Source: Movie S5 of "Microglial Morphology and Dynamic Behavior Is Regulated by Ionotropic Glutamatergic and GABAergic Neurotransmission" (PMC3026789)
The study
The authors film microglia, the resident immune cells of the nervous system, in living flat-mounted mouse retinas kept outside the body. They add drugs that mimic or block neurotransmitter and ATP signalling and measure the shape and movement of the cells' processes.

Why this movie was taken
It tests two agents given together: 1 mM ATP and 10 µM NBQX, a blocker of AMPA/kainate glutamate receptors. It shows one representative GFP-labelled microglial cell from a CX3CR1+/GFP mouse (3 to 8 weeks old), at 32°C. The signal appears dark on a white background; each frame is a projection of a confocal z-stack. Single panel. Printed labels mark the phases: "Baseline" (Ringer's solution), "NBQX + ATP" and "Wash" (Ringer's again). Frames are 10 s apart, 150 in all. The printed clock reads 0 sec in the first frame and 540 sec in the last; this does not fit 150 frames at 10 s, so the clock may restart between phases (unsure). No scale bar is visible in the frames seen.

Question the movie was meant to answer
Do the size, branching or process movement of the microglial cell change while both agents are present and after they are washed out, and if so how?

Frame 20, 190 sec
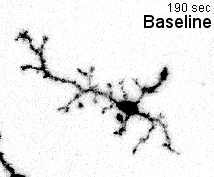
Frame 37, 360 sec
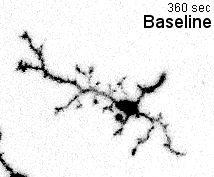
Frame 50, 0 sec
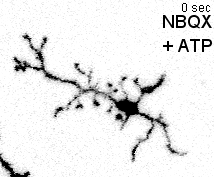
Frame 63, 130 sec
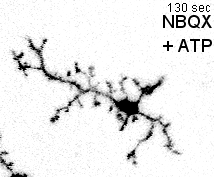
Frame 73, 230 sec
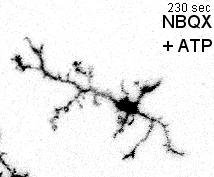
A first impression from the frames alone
A stable ball in a pale halo, bounded by a thin GFP arc, becomes a ring and then lacework as the drugs arrive. Seen: through most of baseline the knob is a solid ball separated from the soma by a narrow unlabelled gap, with a thin arc of GFP partly closing around it (clear in frames 18, 30, 35, 39 and 43). It is one of the steadiest structures in a cell that rebuilds its twigs every minute or two. From about 60 sec of NBQX + ATP it thins, by 100 to 130 sec it is a hollow, patchy ring, and by 190 to 270 sec it is a lacy cluster with small holes beside a regrown, thicker short process. Known from other work: microglia can form phagocytic cups and pouches, and ATP has been reported to trigger macropinocytosis in cultured microglia. Inference: the ball could be a stored bulb of cytoplasm released into the neighbouring process, a ruffling lamella with fenestrations, or an uptake compartment that opens when ATP arrives. The notes treated it only as a cytoplasm reserve and did not explain the halo and arc.

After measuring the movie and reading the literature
A microglial knob frays during ATP treatment
In one retinal microglial cell, a small GFP-filled knob stays put for eight minutes and then fades and frays while ATP and a glutamate blocker are present; it is joined to a neighbouring process, a lasting hollow ring is not confirmed, and the cause is untested.

What is seen is one event in one cell. A compact GFP-filled knob beside the soma of a retinal microglia is steady through baseline (dark in 98% of baseline frames within 3 px). From frame 53, about 30 s into the NBQX+ATP label, its signal falls beyond baseline scatter; by frame 77 the fixed region is at a third, and it does not recover.

Much counts against the fuller story. The rim and the neighbouring process were shrinking before the label changed. The knob is not an isolated ball: a stalk ties it to the base of the short process, the 'arc' is that base, and the 'halo' is the loop between. Its core is clipped on the display, so 'solid' is unknowable. A hollow ring is not sustained: the detector finds a one- or two-pixel hole around frames 62-64, yet finds a clear ring in a Movie S4 knob in plain Ringer's.

Does ATP disperse knobs? I counted knobs automatically in all six movies. Ten of 33 were lost within 240 s of ATP, against 2 of 67 knob-windows in Ringer's and 2 of 20 in NBQX alone. But the losses come from two of three ATP cells (S5 5/17, S4 5/9, S6 0/7); most knobs survive; bicuculline (3/6) and AMPA (1/1) gave losses too; the field dims at the same time; and the knob in question scores 0.83, not lost, when 4 px of movement is allowed, because the regrown process lies beside it. The claim is therefore narrow: more knobs fade in two ATP-treated cells than in their own baselines. In S4 the visible outcome is a spray of thin twigs.

The best reading is a terminal bulb on a side branch that frays as the arbor branches. The cause in this cell and the flow of cytoplasm are untested: the anticorrelation disappears in frame-to-frame changes, and the process gains more than the knob loses. An uptake compartment is unlikely because known pouches are labelled shells round unlabelled targets, but z-planes and cargo labels are missing.

The source paper reports larger, more branched arbors with NBQX+ATP, and Fig. 7A shows this knob at baseline without comment. What remains new is a small local detail of that response.

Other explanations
(1) Ruffling or fenestrated lamella (about 14%): FOR lacy signal in frames 64-77 and the brief hole near 63-64; the source paper cites ATP-induced ruffling in cultured microglia. AGAINST no resolved sheet; a projection of twigs looks the same. (2) Uptake compartment or cup opening on ATP (about 4%): AGAINST the knob is GFP-filled, while known pouches are GFP shells round unlabelled targets; open loop, no closed shell, no lasting ring, and the clearest ring (S4) is in Ringer's. No cargo label, so not excluded. (3) Unrelated twigs at different depths (about 4%): AGAINST stalk continuity through baseline; projections cannot settle it. (4) Focus loss or bleaching only (about 3%): AGAINST fall to 33% by frame 77 while the field is at 87% and adjacent twigs brighten; contributes later. Separate question of cause: spontaneous remodelling coinciding with the switch (about 30-40%): FOR pre-label decline of rim and process and 2 baseline losses in this same cell; AGAINST 2/32 baseline knob-windows against 5/17 in NBQX+ATP in S5.

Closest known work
PMC3026789 (opened, source) is nearest: same cell, ATP with or without NBQX enlarges and branches the arbor, and ATP ruffling in culture is cited. Left as new: only the unremarked local detail that one compact bulb frays. PMC4881984 (opened, passages): phagocytic pouches and 'ball-and-chain' engulfment; those are GFP shells round an apoptotic cell, not a filled knob. PMC5783715 (opened, passages): processes converge on ATP; surveillance depends on THIK-1; no bulb dispersal in passages read. PMC8454080 (opened, passages): BzATP retracts retinal microglial processes, the opposite direction. PMC5331284 and PMC7290360: seen in search only. ATP-induced macropinocytosis in microglia was not located and remains a lead.

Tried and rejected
Drift and splices: jumps at frames 49/50 and 95/96 vanish without the label area. Mass transfer: unproved after differencing. Lasting ring: only a 1-2 px hole around frames 62-64 (isolated shallow hit at 57). First hole search picked up the halo, so it was repeated with a tight centre. Upper-right bulb coordinates wrong in a check, redone; it shrank in baseline, so it counts against a simple ATP effect. General rule that ATP disperses knobs: tested in all six movies and narrowed, since S6 gave 0 of 7 and other drugs gave losses.

